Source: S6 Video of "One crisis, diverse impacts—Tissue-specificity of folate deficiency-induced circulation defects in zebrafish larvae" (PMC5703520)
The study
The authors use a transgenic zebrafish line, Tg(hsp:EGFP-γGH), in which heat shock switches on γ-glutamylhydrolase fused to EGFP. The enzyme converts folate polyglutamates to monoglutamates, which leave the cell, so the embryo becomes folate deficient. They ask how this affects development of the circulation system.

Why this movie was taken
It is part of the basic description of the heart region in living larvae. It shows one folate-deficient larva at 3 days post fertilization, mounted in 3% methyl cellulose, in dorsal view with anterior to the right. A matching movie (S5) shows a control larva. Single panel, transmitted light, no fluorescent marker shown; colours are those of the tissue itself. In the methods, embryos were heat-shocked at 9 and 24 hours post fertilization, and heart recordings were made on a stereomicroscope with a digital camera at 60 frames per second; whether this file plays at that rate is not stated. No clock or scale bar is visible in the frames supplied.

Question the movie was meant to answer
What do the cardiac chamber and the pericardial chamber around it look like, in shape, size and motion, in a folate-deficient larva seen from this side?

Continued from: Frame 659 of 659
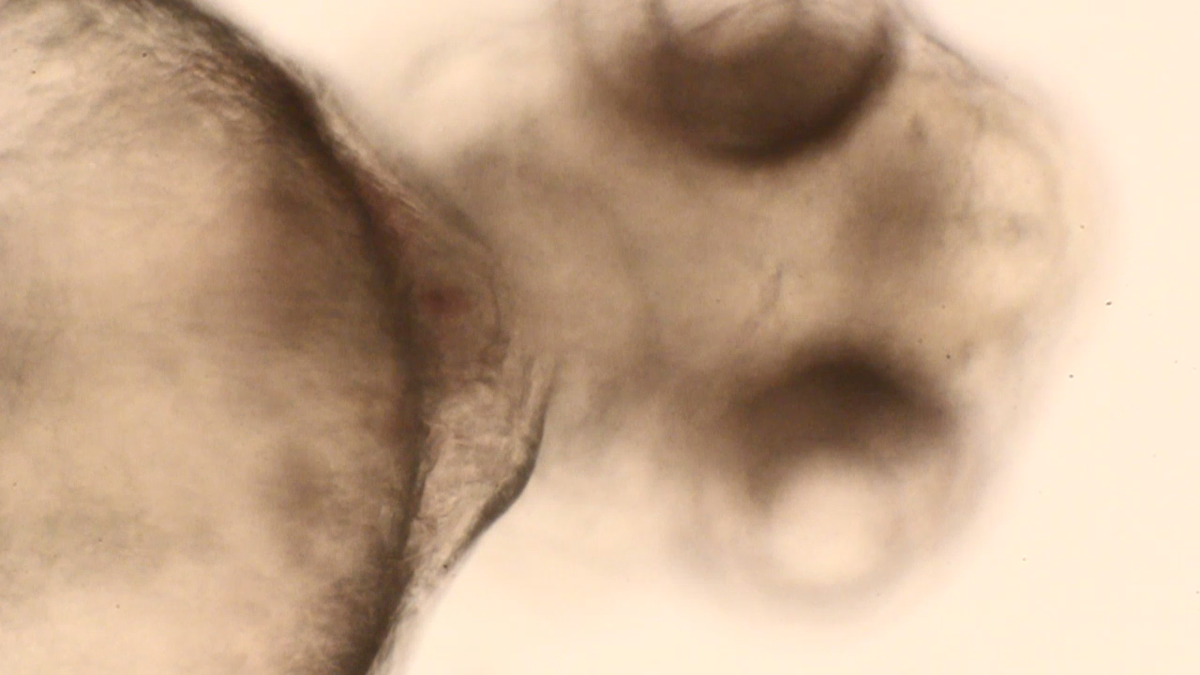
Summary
Venous blood crosses the yolk into the atrium, passes through the atrioventricular canal into the ventricle, and leaves toward the gill arches. In this folate-deficient larva that order is visible in every beat. Blood gathers at the yolk margin, swells briefly into a pocket on the larva's left (frames 1, 107, 237, 433, 651), and disappears from it as the midline chamber reddens (frames 3–5, 109–111, 653–655). The midline chamber stays full for several frames, then pales (frames 99–105, 337–341, 445–449, 553–559). The pocket fills again only after it has paled. This makes the left compartment the atrium and the midline one the ventricle. The view is described as dorsal, but heart and yolk are uncovered by trunk or hindbrain, so it is probably from the belly, and the chambers then lie as in normal rightward looping.

About 30 beats pass, regular at about 22 frames each, with no dropped beat seen. At 60 frames per second that would be about 166 per minute, against about 159 in the control, so rate is not reduced if both files keep that timing. The kymograph's long displacement is mostly whole-larva drift and does not indicate swelling.

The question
The heart is compact and pressed against the yolk. The ventricle is rounded, with a double-contoured wall around a blood core that broadens and shrinks each beat. The atrium shows only as blood bulging from the yolk margin into the left pocket for about a fifth of the beat. The pericardial chamber is a thin-walled, tapering pocket whose depth ahead of the yolk stays constant throughout. In the control (S5), two larger, well-spread chambers lie in a long triangular sac, and the atrium holds blood for about half the beat. Scaled to the gap between the eyes, the deficient sac reaches only about half as far ahead of the yolk. So this view shows a small, crowded heart region rather than a swollen sac, with pumping order and rhythm preserved. This is one larva of each kind, and differences in tilt and focus could exaggerate the contrast. Absolute size and ejection cannot be obtained without scale.

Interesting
1. The ventricle has a broad pale rim around a small blood core (frames 117, 225, 447), less obvious in the control, where blood spreads through more of the chamber. This could be thick myocardium, retained cardiac jelly from delayed maturation, or simply less blood. Confidence is low, since an end-on view could widen it. A myosin reporter with an endocardial reporter would identify the layer.

2. The atrium seems partly hidden against or behind the yolk front, so the chambers may not have spread apart as in the control. Blocking folate metabolism with methotrexate gives incompletely looped hearts (PMC3410756), so reduced looping or unfolding is possible, although the left-right order looks normal. Confidence is low to moderate. Chamber angle and atrial position could be measured by light-sheet imaging in deficient, control and folate-rescued larvae.

3. The bulky yolk lies tight against the heart, and a streak at its margin on the larva's right stays red through the beat. The streak is probably normal venous return, as the control has reddish spots at both yolk corners. The yolk may reflect delayed growth or slow yolk use, and could itself crowd the heart. Yolk area, body length and heart position could be followed over time with stage-matched controls and folate rescue.

